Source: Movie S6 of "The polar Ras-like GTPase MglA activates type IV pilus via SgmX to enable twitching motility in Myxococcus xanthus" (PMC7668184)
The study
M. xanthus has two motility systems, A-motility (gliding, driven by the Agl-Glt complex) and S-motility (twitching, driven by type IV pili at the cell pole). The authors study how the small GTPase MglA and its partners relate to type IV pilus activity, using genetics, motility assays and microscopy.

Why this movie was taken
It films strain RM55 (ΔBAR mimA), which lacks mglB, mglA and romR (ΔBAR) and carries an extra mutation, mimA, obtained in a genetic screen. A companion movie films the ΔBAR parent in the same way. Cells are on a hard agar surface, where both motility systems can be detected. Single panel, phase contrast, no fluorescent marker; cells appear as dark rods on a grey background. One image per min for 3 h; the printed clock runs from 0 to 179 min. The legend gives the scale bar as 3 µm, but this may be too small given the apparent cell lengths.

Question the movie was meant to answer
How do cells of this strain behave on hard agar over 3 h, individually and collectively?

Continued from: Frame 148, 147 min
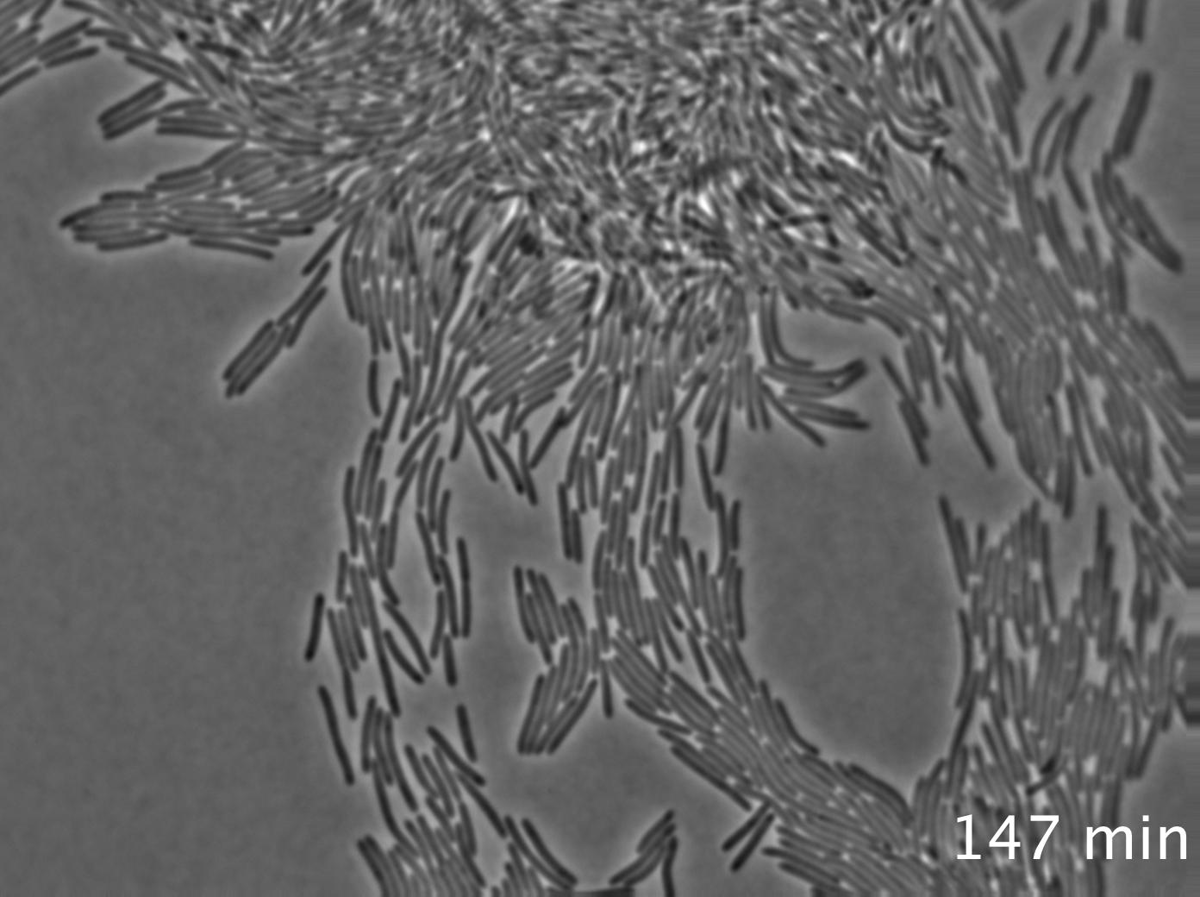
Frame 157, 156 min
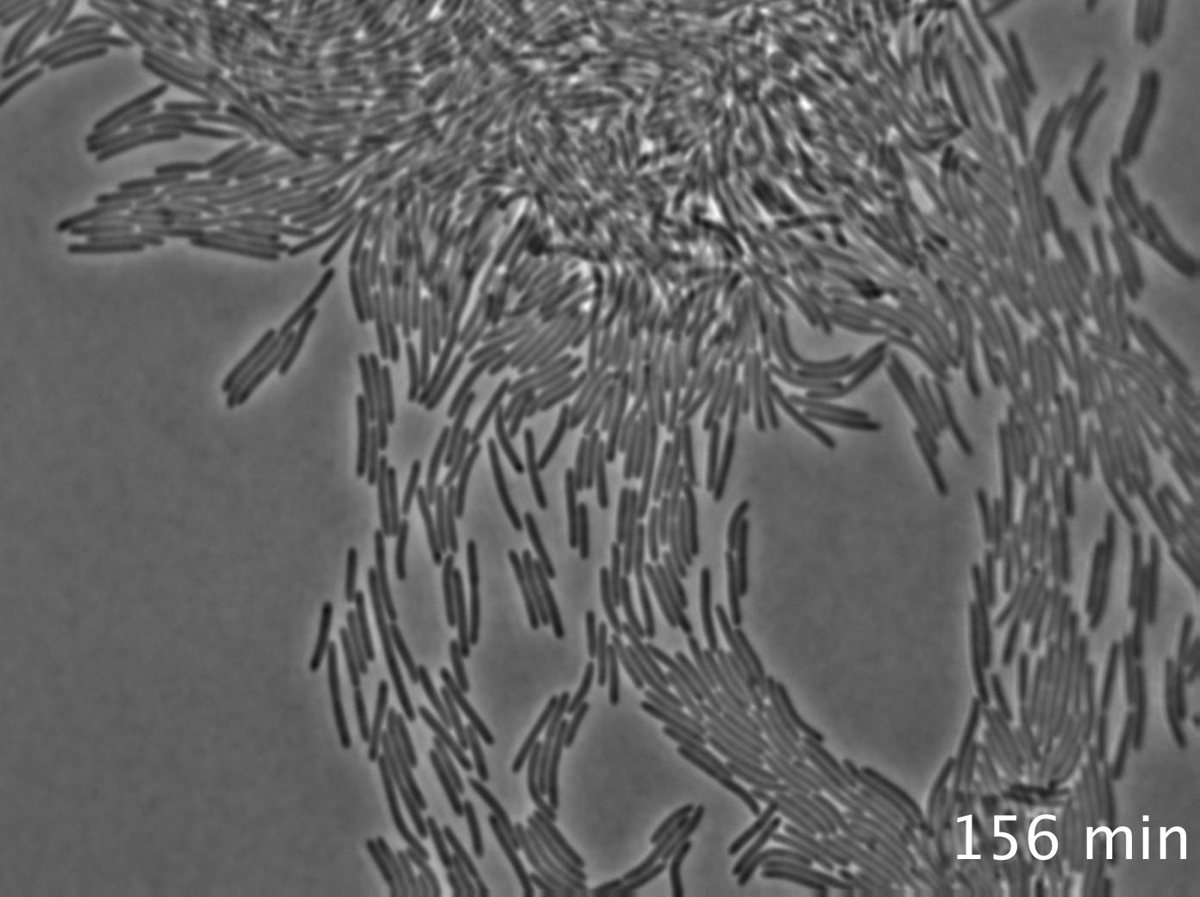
The cells have repaired one link and built another, so no break described at 147 min should be taken as a final separation. Stream cells and the sheet's ragged inner rear came together again by about 150–152 min, and by 156 min they form one continuous column. On its outer side, bare slits have opened between files.

The middle tongue's side cluster split by 150 min. About four cells were left as a packet that then barely moved. The rest stretched into a thin bundle that met cells on the raft's inner flank by about 150–153 min, so tongue and raft are now joined. Pili gripping exopolysaccharide on facing cells could draw two groups together like this, and pressure from the distant mass hardly could, though existing headings may contribute.

A cell from the mass's margin reached the stalled packet by 156 min, again by approaching it. The tongue's outer flank lost its file to the mass, stranding a few cells. The lone cell and close pair stay put, although curved cells from the tongue now lie along one member of the pair.

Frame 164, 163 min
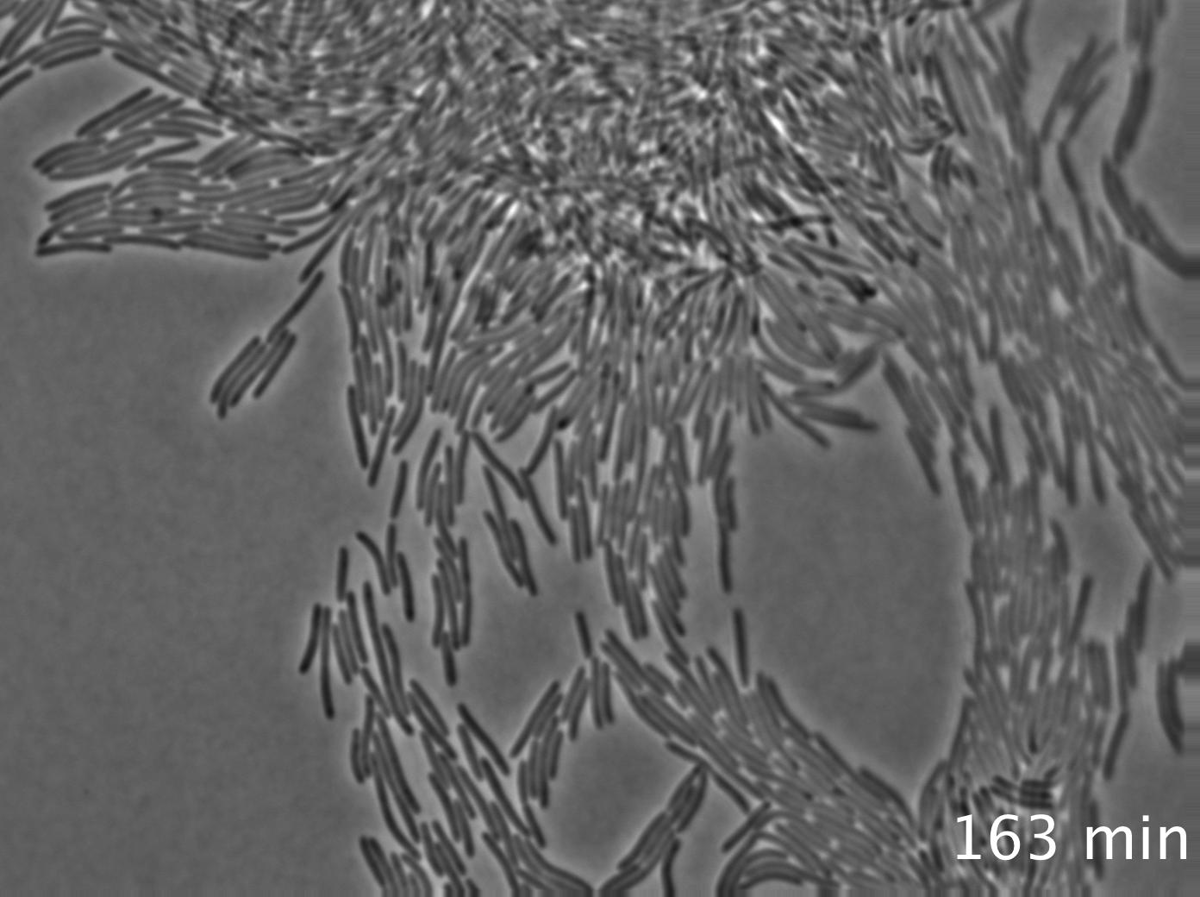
The cells are weaving groups into a network while its links to the mass come and go, and two kinds of stalled cell have started moving. After the newcomer's arrival, the packet slid back toward the mass by about half a cell length or more beyond drift. Its cells staggered and now form a chain to the margin. Renewed contact may have supplied exopolysaccharide for pili to grip, though the cells could have restarted independently.

One cell of the close pair, immobile until now, began sliding lengthwise away from the tongue at about 161–163 min, after curved cells from the tongue had aligned along it. They may have given its pili a grip or simply dragged it. Its partner stays.

A thin file from the raft slid on past the lone cell and touched the tongue's near flank by about 162 min, making a second bridge between them, while the lone cell beside it did not move. Beside the stream feeding the raft, a small side cluster drew out and its outer cell separated. The tongue's own links to the mass thinned: one file now ends short of it and a slender chain remains.

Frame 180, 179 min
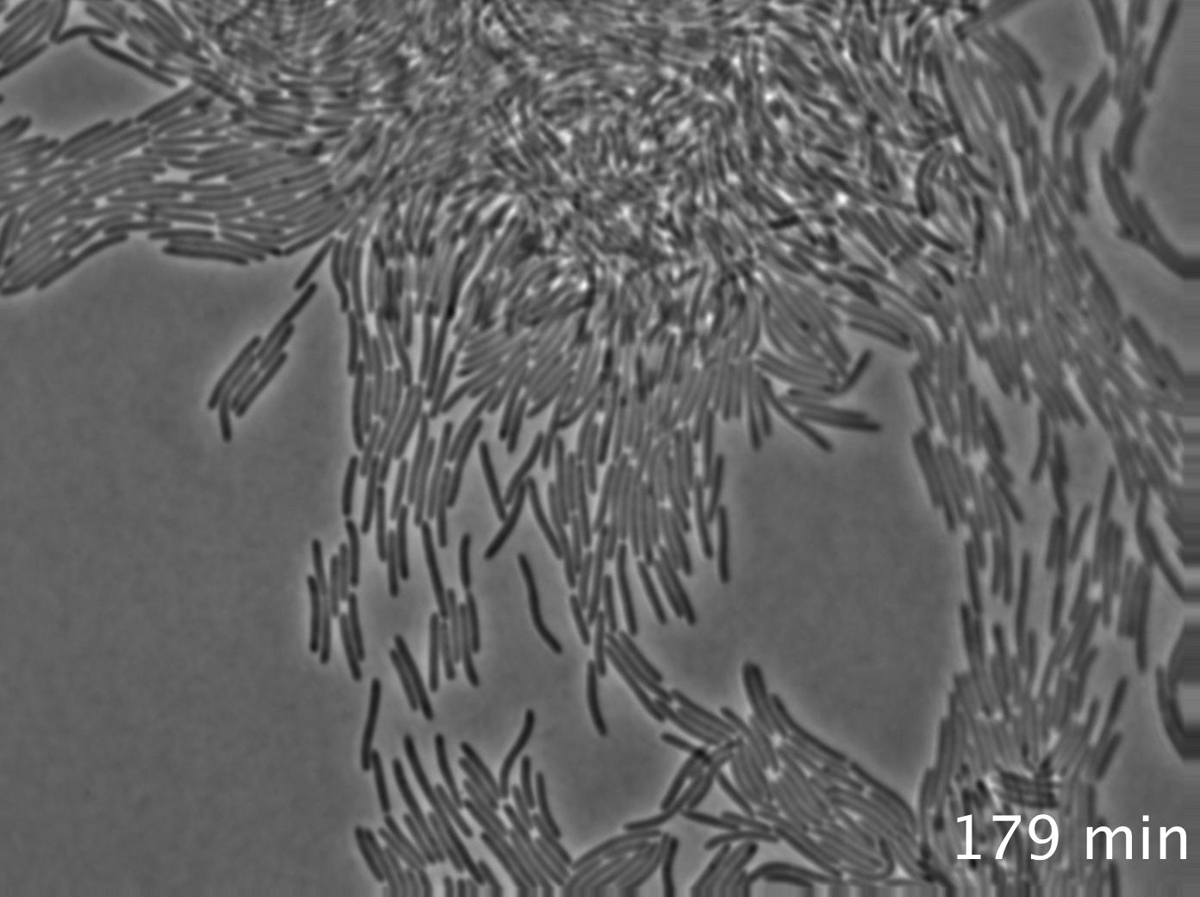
The cells end the film still trading contacts, and cells that lose close neighbours still stall. The packet that had restarted came apart: most of its cells rejoined the mass's margin, while one slid out, lost contact and barely moved from about 171 min. This supports contact-dependent pulling, probably by pili on neighbours' exopolysaccharide.

The remaining cell of the close pair slid away from the tongue by about a cell length from about 168 min, alongside neighbours that had gathered there. The lone cell stays put although other cells lie against it, so neighbours do not set every cell moving.

The curved bundle between tongue and raft thinned into a chain and broke by about 174 min, most of its cells joining the raft, but the other bridge, past the lone cell, thickened and persists. The raft's rear withdrew about a cell length or more. The tongue now hangs by a slender file. The sheet's column thinned at its base, then was partly refilled. On the mass's far flank, separate fingers merged into a broad, advancing lobe.

RM55 thus moves mainly as cohesive groups, probably by S-motility without MglA. Attributing this to mimA requires the ΔBAR parent, and pili are not visible here.

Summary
RM55 cells moved as cohesive, aligned groups, although they lack MglA, MglB and RomR. Other work indicates that Agl-Glt gliding needs MglA, and that type IV pili bind exopolysaccharide on neighbours and retract. Pili are therefore the probable motor here. At 0 min the cells formed a dense mass with blunt marginal tongues. By 23–44 min they were sliding outward in files, and by 82 min they had formed long streams. Isolated cells showed only stage drift.

From about 67 min the streams stretched, and bare gaps opened behind advancing cells, most clearly at 102 min. Pressure from growth and crowding explains such gaps poorly, though it may have helped at the margin. Cells repeatedly broke and rebuilt links between streams and mass, and some slid back toward the mass at about 127–140 min. Cells that lost neighbours often stalled; some moved again after renewed contact. The close pair, immobile for over 2.5 h, slid away after neighbours aligned along it. By 179 min the streams were joined to the mass by loose or slender files, while a broad lobe advanced on another flank.

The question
The movie clearly answers how the cells behave. RM55 cells move actively over 3 h, but almost only in groups. The 0, 82 and 102 min frames show streams extending and separating, while the 134 and 179 min frames show links being remodelled. I saw no convincing gliding by isolated cells, although few were available.

In the companion movie the ΔBAR parent sent out no streams. Its mass stayed compact, growing about 70% in area over 3 h with a typical margin advance near one cell length, and the isolated cells I tracked kept their places. The group movement is therefore specific to the mutant in this comparison, consistent with mimA restoring it.

The movies only partly answer the mechanism. The contact dependence fits S-motility, since isolated cells lacking gliding do not move on agar (PMC4731782). The study's supplement maps mim mutations to mxan_5766, which encodes SgmX, an MglA-GTP effector needed to make pili; cells lacking MglA still make a few pili but do not move by them (PMC7519303). Altered SgmX could thus probably activate pili without MglA. Pili are not visible here, and a pilus-deficient control is missing.

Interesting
1. The middle tongue touched the close pair at about 70 min without moving them, yet they slid off one after the other, from about 161 and 168 min, once tongue cells lay along them. The lone cell never moved, even with neighbours against it. Side-by-side alignment may help pili grip, or the pair may have been dragged. I am confident of the timing, not the cause. Labelled pilin and an exopolysaccharide stain would separate these.

2. Neighbouring cells slid in opposite directions at the sheet's rear by 134 min. Without the polarity proteins, pili might work at either pole, or cells may simply have faced opposite ways. I am fairly sure of the opposed motion, but not whether individual cells reversed. Imaging sparse labelled cells every few seconds, with tagged pilus motor proteins, would test this.

3. A darker patch spread through the sheet faster than its edge between 82 and 102 min. These are probably cells climbing over neighbours, whose exopolysaccharide may offer better grip than agar. I am moderately sure of the layering, less of the cause. Confocal tracking over normal or exopolysaccharide-deficient cells would test it.

